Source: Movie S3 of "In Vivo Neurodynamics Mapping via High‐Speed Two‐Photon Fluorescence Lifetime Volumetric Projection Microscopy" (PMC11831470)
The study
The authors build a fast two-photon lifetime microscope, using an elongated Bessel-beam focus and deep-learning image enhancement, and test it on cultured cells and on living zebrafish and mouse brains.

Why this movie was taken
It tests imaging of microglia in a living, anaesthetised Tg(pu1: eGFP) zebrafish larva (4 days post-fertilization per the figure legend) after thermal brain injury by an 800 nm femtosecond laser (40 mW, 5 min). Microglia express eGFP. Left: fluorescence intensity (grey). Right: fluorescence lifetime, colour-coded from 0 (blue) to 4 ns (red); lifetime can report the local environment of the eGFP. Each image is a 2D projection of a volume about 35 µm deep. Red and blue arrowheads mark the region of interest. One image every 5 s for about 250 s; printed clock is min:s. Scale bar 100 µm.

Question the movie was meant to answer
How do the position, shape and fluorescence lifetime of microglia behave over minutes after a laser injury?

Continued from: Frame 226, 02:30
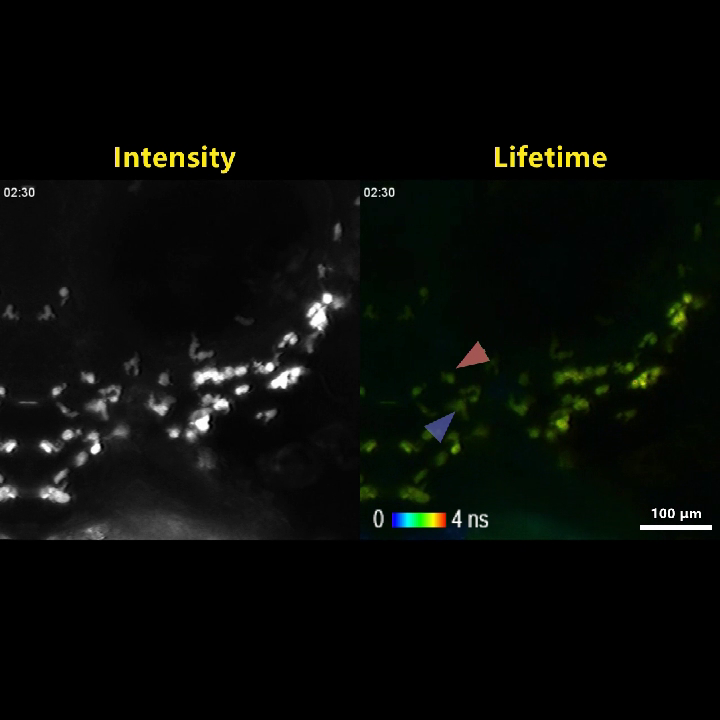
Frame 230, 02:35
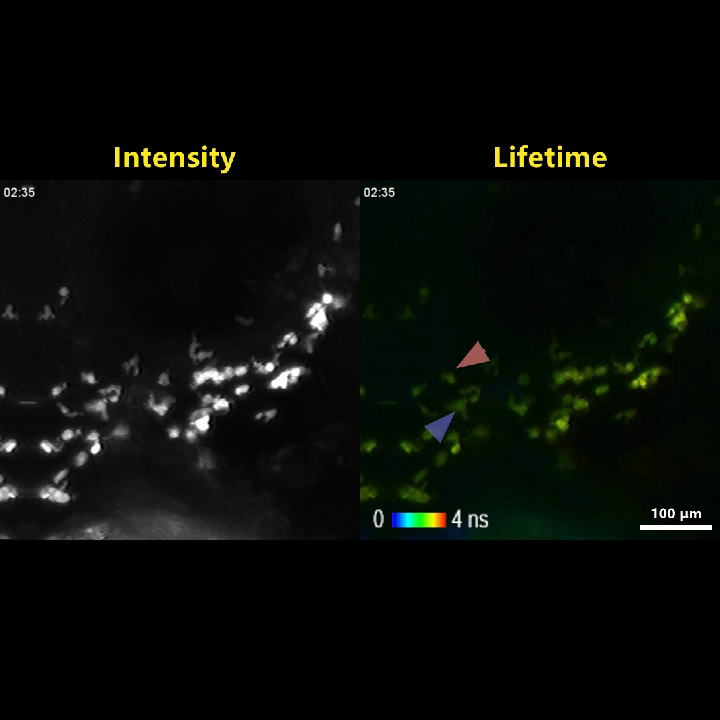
The microglia pause over these five seconds: no body travels and no edge clearly advances or retracts. The red-arrowhead cell stays compact, the cell above the band keeps its L-shape, and the ring on the blue-arrowhead cell stays closed.

The longer record says more. After about two and a half minutes most bodies, including the red-arrowhead cell, lie within a few micrometres of where they began. A minority have moved: the isolated cell by about 20 µm and one bright band cell by about 15 µm, in unrelated directions. Zebrafish microglia in uninjured tissue include both settled cells (about 0.7 µm per minute in the tectum, PMC9674339) and a patrolling fraction (about 1.5 µm per minute in the spinal cord, PMC4553390). The two movers exceed both figures, so they may be other myeloid cells, or the printed clock may run short of real time.

Cell lifetimes stay around 2.5–2.7 ns, so there is still no detectable change around eGFP.

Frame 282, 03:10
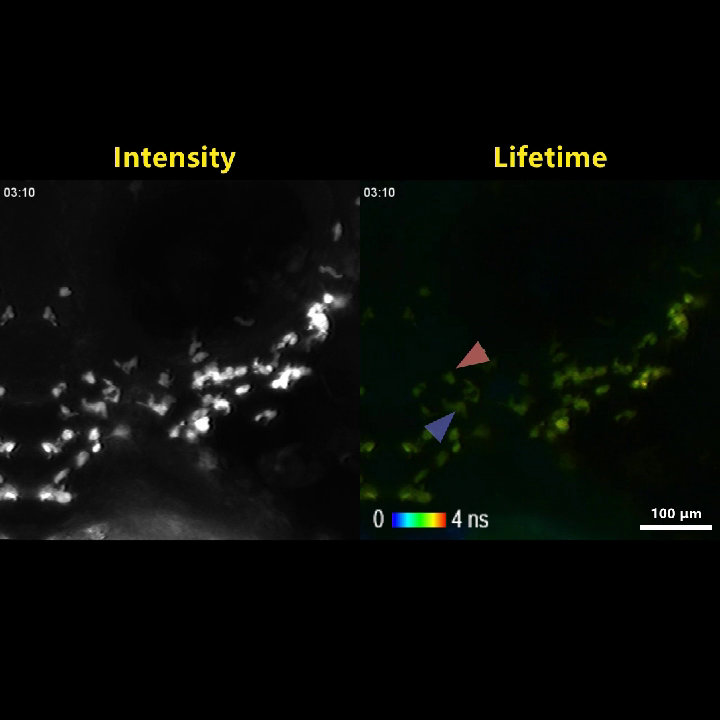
Several microglia reach outward again. The isolated cell beyond the red-arrowhead cell, which had drawn in by 02:15, opens into angular limbs by 02:50 and spreads them sideways by 03:10. A larger cell between the blue-arrowhead cell and the band becomes spiky and sends out an arm that gains about 10 µm over half a minute, a speed near that of microglial filopodia. Beside the band's upper cluster, a small dim cell draws out into a wavy strand.

The bright chain cell beyond the blue-arrowhead cell does something different: eGFP drains from its old body into the branch it grew in the first minute, and the two are now about equally bright. This looks like a cell moving its body into a branch, unless a second cell lies there. The ring on the blue-arrowhead cell remains closed, and the L-shaped cell above the band parts into two oval bodies.

The limbs share no clear direction, which suits surveillance. Cell lifetimes stay around 2.5–2.7 ns, with no detectable change around eGFP.

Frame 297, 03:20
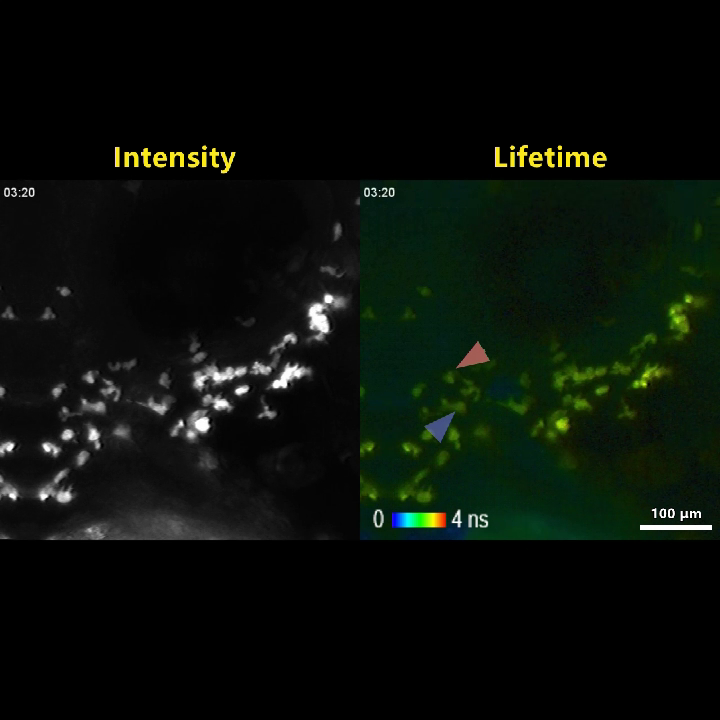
Several microglia reshape quickly, each in its own direction. The spiky cell between the blue-arrowhead cell and the band lengthens its arm into a fine process, now perhaps 25 µm long. The isolated cell flattens sideways into a lobed strip. On the other flank of the band, a second dim cell, separate from the one above the upper row, branches and by 03:20 sends an arm about 15 µm long toward the band. The ring on the blue-arrowhead cell opens into a hook after about a minute and a half; with no cargo seen, an aborted engulfment is possible (about 40% of cups abort in zebrafish, PMC9674339), as is a loop simply uncurling. The wavy strand by the upper cluster lengthens to the edge of the field.

Actin remodelling probably contributes, but these gains are too fast for microglial extension. Nearly all mobile cells change most at this step and tissue texture shifts slightly too, so a small depth change or a missed interval probably adds to them.

The arm skirts a cell-free patch of short lifetime, near 1 ns in every image so far, which is probably autofluorescence. Cell lifetimes stay around 2.5–2.7 ns; the lifetime panel brightens field-wide, so this is not a cellular response.

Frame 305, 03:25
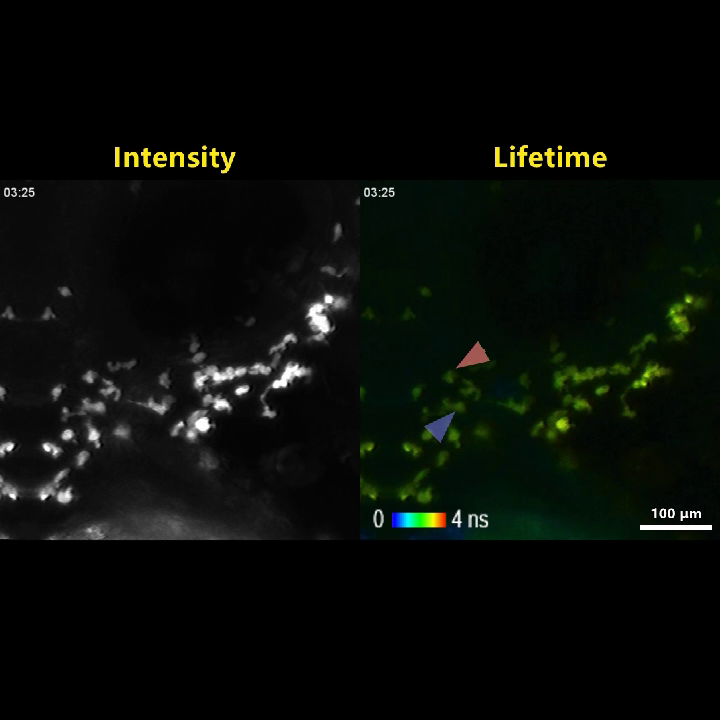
The dim cell on the band's far flank now seems joined to the bright cells above it. The arm it had raised by 03:20 meets the band by 03:25 as a thin, kinked strand, closing a remaining gap of about 10 µm, while its lower body stays put. Even so, some 25 µm appeared in ten seconds, far too fast for actin-driven microglial extension, so part of the strand was probably already there and moved into the imaged depth, or came down from the band cell itself. A projection also cannot show whether it touches the band cells or merely overlaps them.

The upper row of the band looks more continuous, now that the bright body which slid toward it lies at its end. The chain cell beyond the blue-arrowhead cell has nearly emptied its old body into its branch, which points upward toward the fan-shaped cell. The spiky cell keeps its long arm, and the arrowhead cells remain in place.

Lifetimes in the cells stay around 2.5–2.7 ns; the short-lifetime patch fades along with the whole lifetime panel, so this is not a local tissue response.

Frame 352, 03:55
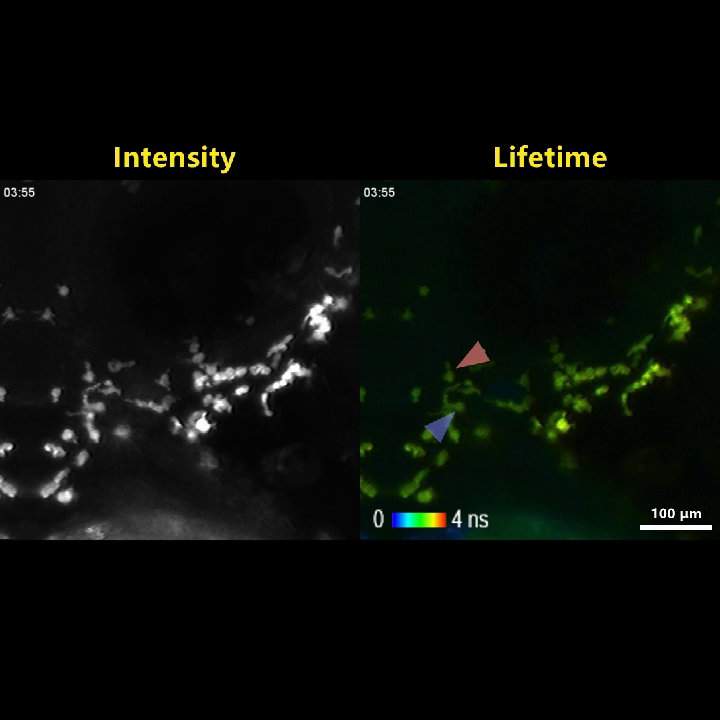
The microglia around the arrowheads now remodel most strongly. The chain cell completes its move: its old body has faded out, and from about 03:30 its new one sends a column up to the fan-shaped part of the blue-arrowhead cell. The cell that had formed the ring flattens and extends a thin strand, which by 03:55 arcs over to meet a knobbed process rising from the fan. The red-arrowhead cell raises a pointed tip from about 03:40. These shapes build over several images, so protrusion is likely, but the projection cannot distinguish contact from overlap.

The strand from the dim cell on the band's far flank thickens and brightens from the band end while its foot shrinks, so cytoplasm may be flowing along it. The isolated cell curls one end into a loop around a dim centre, perhaps a short-lived engulfing cup, but no cargo is visible.

The touching pair changes too. Its lifetime falls from about 3.0 ns to 2.7–2.8 ns, like its neighbours, as the cells there stretch into a chain. This may be the long-lifetime material spreading out or leaving the imaged depth; other cells stay around 2.5–2.7 ns.

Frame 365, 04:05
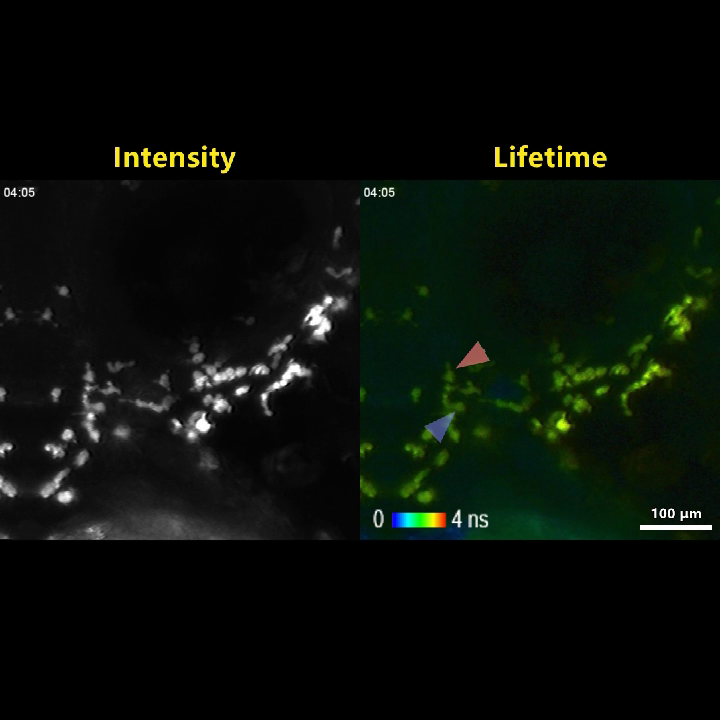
The microglia between the arrowheads keep rearranging their processes while their bodies stay anchored. Below the red-arrowhead cell, labelled material now forms a more continuous vertical chain toward the blue-arrowhead cell, while the upper part of the 03:55 arc thins and the lobed cell beside it takes on a forked outline. The blue-arrowhead cell's fine outward process also fades. Extension on one side with withdrawal on another fits local actin assembly and disassembly, though processes shifting in depth could look similar, and the chain cannot be taken as cells in contact.

The isolated cell beyond the red arrowhead opens its loop by 04:00 and is a wavy, lobed strip by 04:05. This weakens my vacuole or engulfing-cup reading; a transiently curled process is more likely.

The spiky cell's long arm and the strand toward the band persist, so they are not momentary artefacts. Cell lifetimes stay near 2–3 ns; the lifetime panel's brightening is field-wide, and recruitment remains unsupported.

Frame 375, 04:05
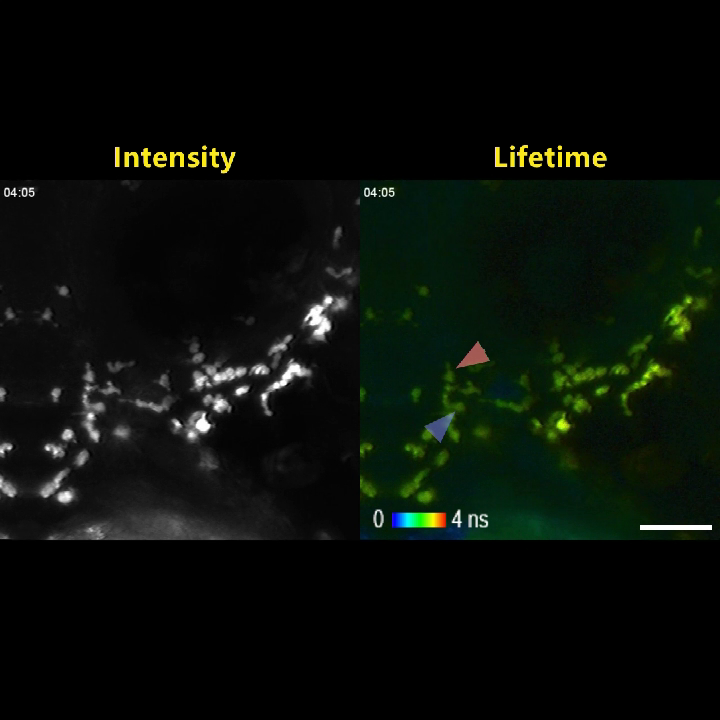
The microglia show no new biological change here. The printed clock stays at 04:05, and the cell bodies, the vertical chain between the arrowheads, the spiky cell's long arm and the strand reaching the band all keep their arrangement. With no recorded time passing, this repeat is not evidence that the cells paused.

Over the roughly four minutes recorded, most cells stayed within a few micrometres of their starting places while their edges extended and withdrew in mixed directions. A few moved their bodies: the isolated cell by roughly 30 µm, one bright band cell and the chain cell by about 20 µm each. Cell lifetimes stayed near 2.5–2.7 ns, apart from the touching pair, which lost its longer value. This is consistent with small-scale surveillance in an uninjured brain, probably actin-driven, with some movement through the imaged depth. It does not show a response to damage, and a stable eGFP lifetime would not by itself exclude one.

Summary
Microglia survey the larval brain by extending and withdrawing processes, engulf dying neurons and sometimes crawl. This movie probably shows the uninjured control, not the injured fish: the paper describes its control as small-scale movement with constant lifetime and its injury movie as showing trajectories, and a companion movie carries drawn tracks. Here most eGFP cells, which could include other myeloid cells, stayed within a few micrometres of their starting places for four minutes. From 00:20 to 00:40 the chain cell beyond the blue arrowhead grew a branch of about 15 µm. Between 02:35 and 03:30 its contents passed into that branch and the old body faded. The isolated cell crawled roughly 30 µm and one bright band cell about 20 µm. At the blue arrowhead a process curled into a closed ring from 01:45 to 03:15, then opened. Remodelling strengthened after 02:50, with the largest step around 03:20. By 04:05 labelled material formed a chain between the arrowheads. Actin remodelling probably drives much of this, but some changes were too fast for growth alone. Median cell lifetime stayed at 2.55–2.61 ns.

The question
This movie probably cannot show the response to injury; it shows the baseline for it. Position: most bodies hold, a few travel about 20–30 µm in unrelated directions, and nothing converges. Shape: cells extend, retract and form loops over tens of seconds. Lifetime: constant overall; the touching pair alone falls, from about 3.0 to 2.7–2.8 ns after 03:25. In the companion movie, probably the injured fish, a tracked cell ends about 140 µm from its start, and only about a fifth of the initially labelled area still overlaps at the end, against about half here; median lifetime drifts from about 2.7 to 2.5 ns. That contrast suggests more movement after injury, but it compares two fish at different magnification, and neither is labelled on screen.

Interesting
1. The blue-arrowhead ring enclosed a dim space of roughly 8–10 µm for about 90 s and then opened. It could be an aborted phagocytic cup; in zebrafish about 40% of cups abort (PMC9674339). It could also be a curled process or two overlapping cells. The ring is certain, engulfment is a guess. A dead-neuron reporter with three-dimensional imaging would test it.

2. The chain cell grew a branch and then moved its body into it. One cell translocating is likely; two cells trading brightness in depth is possible. Several rates here, about 8–30 µm per minute, exceed reported zebrafish microglia (body speeds about 0.7–1.5 µm per minute, PMC9674339 and PMC4553390). The movers may be other leukocytes, the clock may run short, or depth shifts may add. A microglia-specific marker and a recorded frame time would separate these.

3. Lifetime differs locally. The touching pair read near 3 ns until about 03:15 and then matched its neighbours as those cells stretched; a cell-free patch read near 1 ns from the first image on. The patch is probably autofluorescence, since it precedes all changes; the pair may reflect a different eGFP environment or mixed signal. Both patterns are measured, but their causes are guesses. Unlabelled siblings and multi-component lifetime fits would help.

